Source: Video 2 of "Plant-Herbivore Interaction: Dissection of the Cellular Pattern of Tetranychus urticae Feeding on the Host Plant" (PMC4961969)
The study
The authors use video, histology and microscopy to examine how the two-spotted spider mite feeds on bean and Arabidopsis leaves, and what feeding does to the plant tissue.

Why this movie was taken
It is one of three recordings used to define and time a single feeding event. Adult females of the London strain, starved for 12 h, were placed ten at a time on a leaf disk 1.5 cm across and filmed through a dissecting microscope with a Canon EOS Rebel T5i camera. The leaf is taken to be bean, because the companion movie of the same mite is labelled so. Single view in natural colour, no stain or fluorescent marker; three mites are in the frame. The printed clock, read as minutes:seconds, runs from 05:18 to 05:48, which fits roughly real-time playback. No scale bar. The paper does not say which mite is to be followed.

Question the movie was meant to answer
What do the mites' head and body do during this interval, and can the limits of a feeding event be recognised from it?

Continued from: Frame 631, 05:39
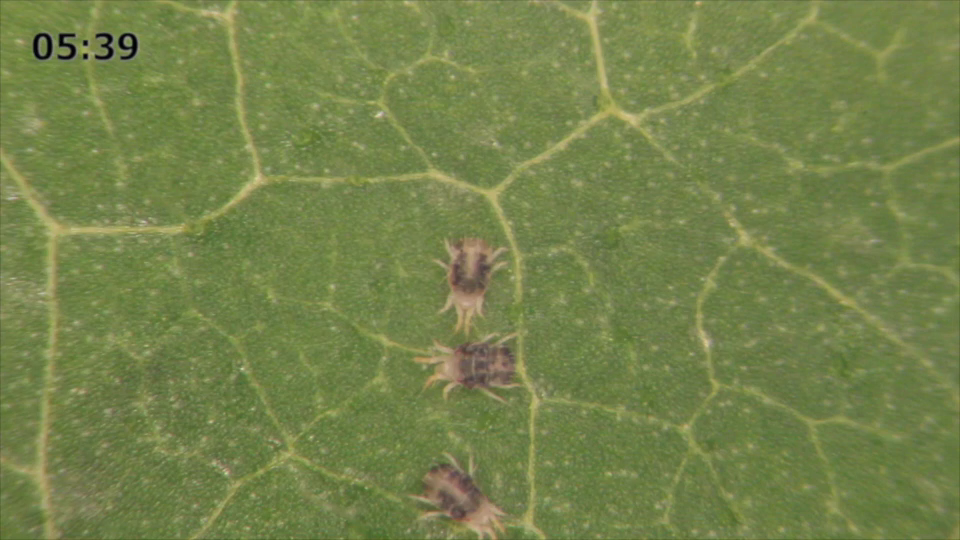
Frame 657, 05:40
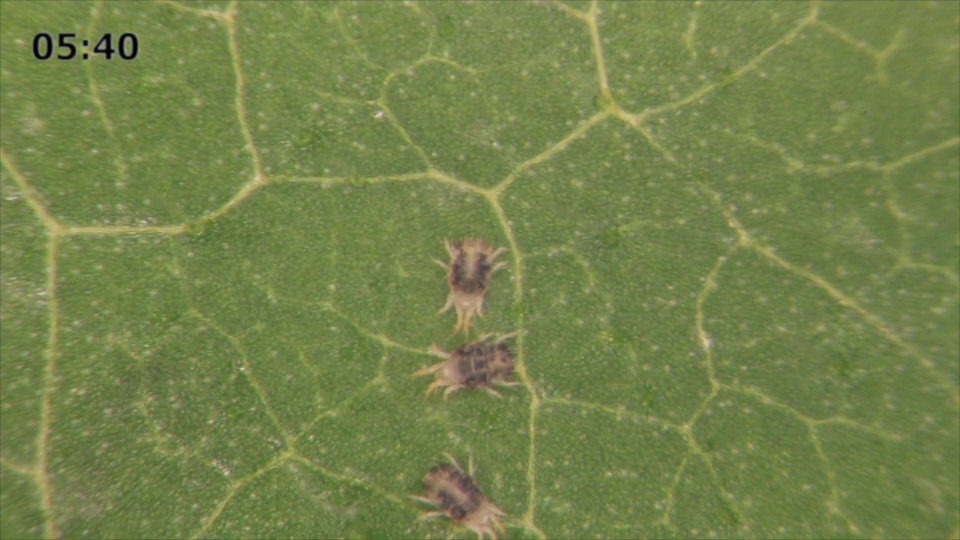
The middle mite turns to her left again, by about 8 degrees, first undoing the brief right swing that closed the last interval and then passing beyond it. Her right foreleg swings progressively across toward her left, and her trunk follows. The line between her reddish eye spots, nearly square to her path before, is now slanted. Early in the turn a second left hind foot is drawn forward and in toward her body, while the right hind feet keep their holds, so her hind stance is being rebuilt one foot at a time.

She therefore did not settle over the spot she faced at 05:39. Returning toward a left turn while moving hind feet fits either rechecking the same small patch or gradually swinging round to leave it, probably with the stylet out. Easing away from the upper mite's forelegs could contribute, but no contact is visible.

The upper and lower mites remain planted, and no feeding boundary can be placed.

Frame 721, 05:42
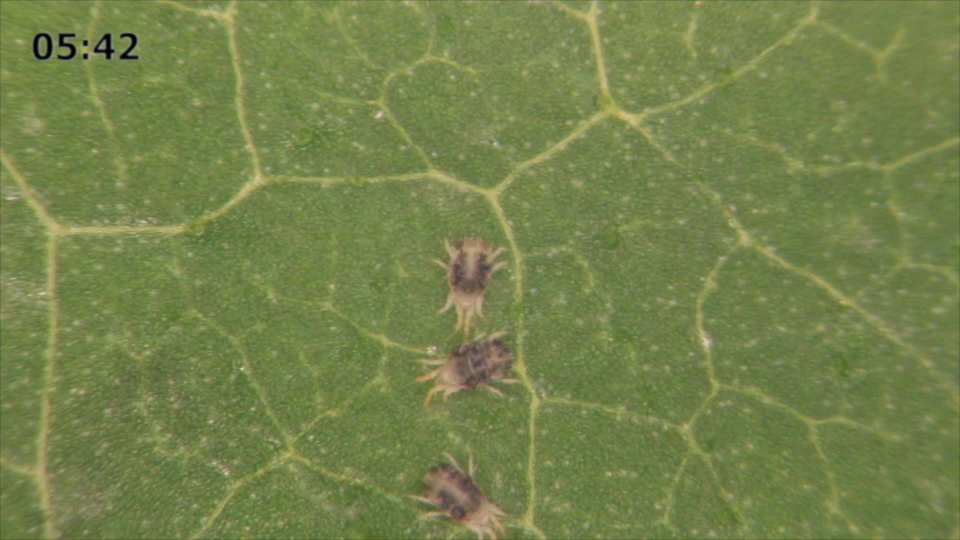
The middle mite continues her left turn, by about 8 degrees and mostly within the first second, then holds nearly still for about the last second. Around 05:41 two right legs step together: the second lets go beside the small vein and swings forward next to the right foreleg, and the rearmost right foot leaves the vein at her rear and plants about a fifth of her body length farther forward. The left foreleg also reaches farther left, while the left hind feet hold.

With this step both rearmost feet have been moved forward off the vein, so the anchor she kept through the earlier swings is gone. Stepping several right legs to follow the trunk gives her a stable stance facing a new direction, with the stylet almost certainly out during the turn if her mouthparts moved with her body. The closing stillness could be a probe, but earlier pauses were soon broken, so it is not a feeding start.

The upper mite stays planted although her forelegs nearly meet, and may touch, her neighbour's right flank. The lower mite also holds.

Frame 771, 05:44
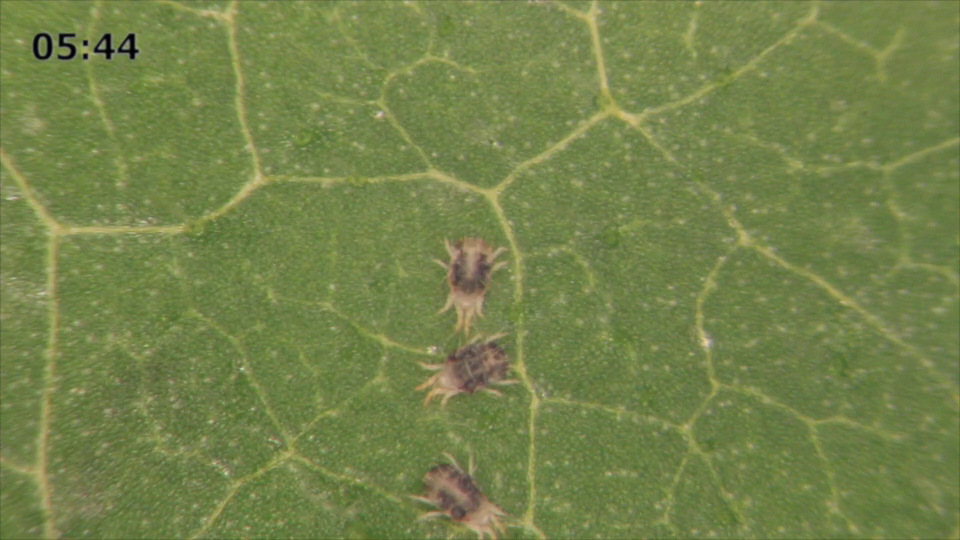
The middle mite keeps still for only about another second before she moves within her stance. Her right foreleg then lifts and replants farther to her left, just after 05:43. Her trunk eases forward and to her left by roughly a twentieth of her body length, opening a gap between her rear and the vein. The left foreleg, the second right leg and the hind feet stay nearly in place. At the very end her second left leg starts to reach farther out on the side she is leaning toward.

Moving the right foreleg first and then leaning after it continues the pattern of foot before body, which fits testing the leaf ahead or the first part of a turn away. Leaning over planted feet could also bring her mouthparts onto a chosen spot, but the fresh foreleg step argues against a probe already under way. The lean also clears her right flank from the upper mite's forelegs, so easing away from a touch is possible.

The upper and lower mites remain planted.

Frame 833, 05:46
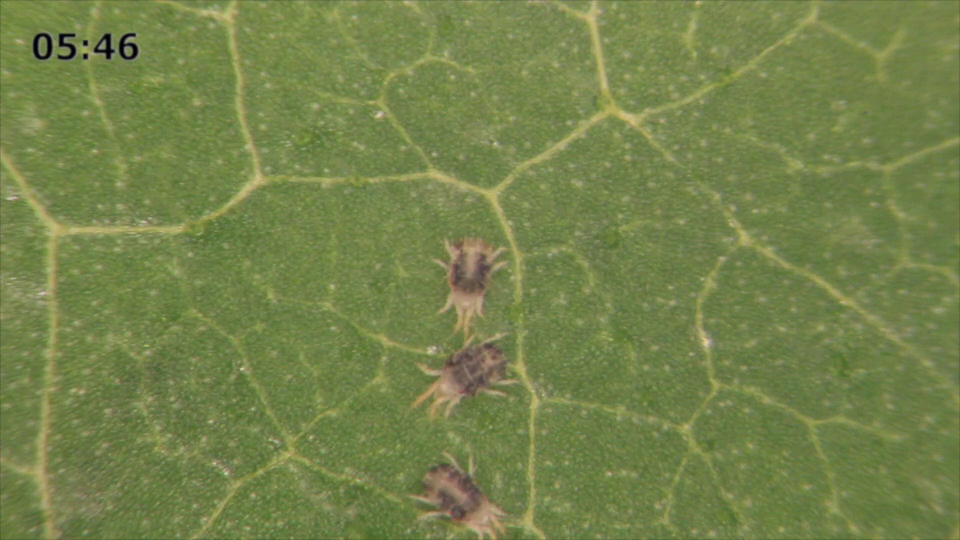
The middle mite turns to her left again and renews her front footing, so the lean at 05:44 did not become a settled probe. Her second left leg finishes its reach and the right foreleg lifts, then the left foreleg steps. Her trunk meanwhile swings gradually by roughly 8 degrees, and late in the interval her right foreleg reaches farther ahead. The second right leg keeps its hold, as do the left hind feet, so she is pivoting within her stance and not walking off.

Moving her front end onto yet another strip of mesophyll means her stylet is probably out or only briefly inserted. She could be sampling for an entry point or turning by stages away from a spent one; the movie cannot show which. One right leg behind the front pairs has also stepped forward and now ends beside the upper mite's foreleg tips, perhaps touching them, which weakens the idea that the lean was avoidance.

The upper and lower mites remain planted, still compatible with feeding or rest, and no feeding boundary is visible.

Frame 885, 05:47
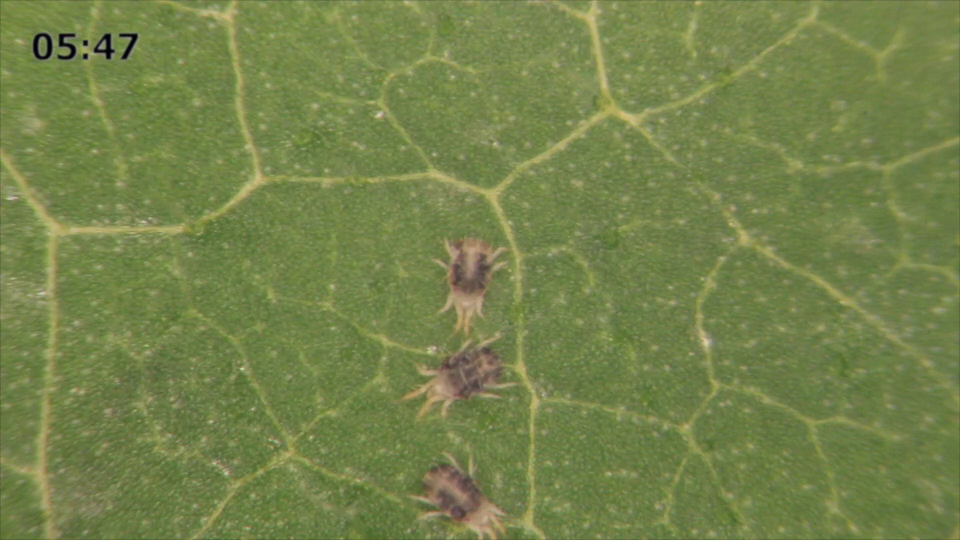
The middle mite edges her front end forward and, after turning a little further left, swings about 6 degrees back to her right, so the leftward turn at 05:46 was not a final direction. Her forelegs lead with new steps, the right one replanting ahead and toward her right before the left one follows. Her trunk eases forward by roughly a twentieth of her body length or slightly more, away from the vein. The second left leg and most hind feet keep nearly the same holds, so this is another reach from a planted stance and not yet a departure.

Replacing both forelegs probably lets her test the next strip of mesophyll, with the stylet out or only briefly inserted. A small gap now shows between her right legs and the upper mite's foreleg tips, yet she swings toward that side, so avoidance explains little here.

The upper and lower mites remain planted. Nearly half a minute of such stillness fits a feeding event outlasting the clip, but equally rest; no feeding boundary is visible in either of them.

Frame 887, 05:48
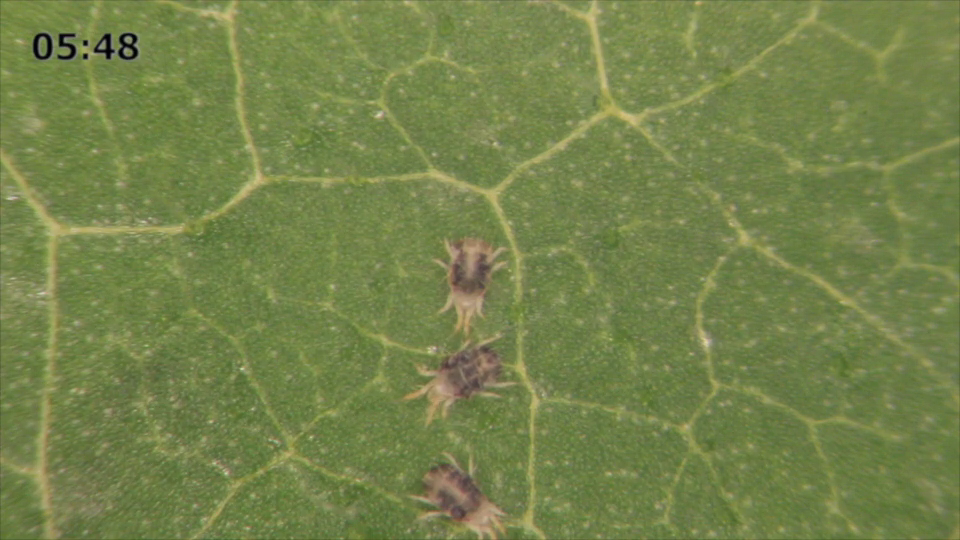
The middle mite is still moving her front feet as the clip ends. In the last fraction of a second her left foreleg lets go of its new hold and swings back toward her left, ending close beside the second left leg; it is still blurred, so whether it has landed cannot be seen. The right foreleg, the second legs on both sides and most hind feet keep their places. Her trunk hardly shifts, so this is the start of a single change of grip and not another turn or advance.

Moving that foot to her left could widen her stance or begin another turn to that side. Nothing suggests settled feeding: her stylet is probably out or only briefly inserted.

The upper and lower mites remain planted, as they have for the whole half minute. The clip therefore separates a mite that has become restless after a long, mostly still stay from two that hold still. Without a visible stylet or a readable head height, it does not show the exact moment at which any feeding event begins or ends.

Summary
Spider mites feed on single mesophyll cells. From other work, a female threads a stylet between epidermal cells or through a stoma and sucks out the contents [PMC11288753]. The stylet is hidden here, so feeding must be inferred from posture.

Companion recordings of the same leaf show that the middle mite stopped at this site at about 00:20 and stayed for five minutes, mostly still apart from short shifts. This clip shows her becoming restless. She rocked over planted feet (05:18–05:25), then swung left, right and left again about her hind feet (05:26–05:32), keeping her mouthparts mostly within about one cell width of their start. She swung strongly right (05:33–05:35), then pushed forward, settled half back and pushed forward again (05:35–05:38). Her hind feet then let go one by one: the rearmost left at 05:38, another left at about 05:39 and the rearmost right at 05:41. She turned left, leaned and reached again until 05:48, ending roughly a quarter body length ahead of her start. The companion shows her walking off within a few seconds. The upper and lower mites stayed planted for all 30 s, which fits feeding or rest.

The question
The movie answers this partly. It shows body movement clearly: the middle mite's trunk turns through nearly 30 degrees in all, advances and retreats, first over fixed hind feet and then with renewed holds (compare 05:18, 05:32, 05:35, 05:39 and 05:48). Head movement is visible only as turning and as apparent lengthening or shortening of the pale front end (05:32). Lowering or lifting cannot be read from above.

The end of a feeding event can be bracketed, not timed. She was mostly still before 05:18 and moving almost continuously from about 05:21, then left soon after 05:48, so this is probably the closing phase of a feeding stay. Her mouthparts first moved well clear of their starting place at about 05:35, and her hind anchor was released from 05:38; these are the best candidates for the stylet being out. Withdrawal is not seen, so the earlier rocking could be stylet removal, re-angling or searching. No start of feeding is visible in this clip. Either still mite could be feeding throughout.

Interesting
First, the middle mite rocked and swung about her hind feet for some 20 s before moving those feet. This could be how a mite works a stylet free, or a local search for another cell before leaving. I am confident of the movement, but only moderately of its purpose. Side-view filming with electrical recording of stylet contact, followed by histology of the exact spots, would test it.

Second, the upper mite kept her stance although her neighbour came within near-contact of her forelegs (05:38, 05:42, 05:46). Inserted stylets might make mites reluctant to respond, or crowded females may simply tolerate neighbours. Confidence is low, with one pair and no confirmed touch. Touching feeding and resting mites with a fine hair would compare them.

Third, all three mites show dark patches through the body wall although they had been starved for 12 h. Gut material may be cleared slowly, or it may be a recent meal, since the middle mite had been at this site for five minutes; from other work, the midgut of feeding mites holds intact chloroplasts [PMC9864819]. Confidence is moderate. Imaging the patches through starvation and refeeding, with gut histology, would test it.

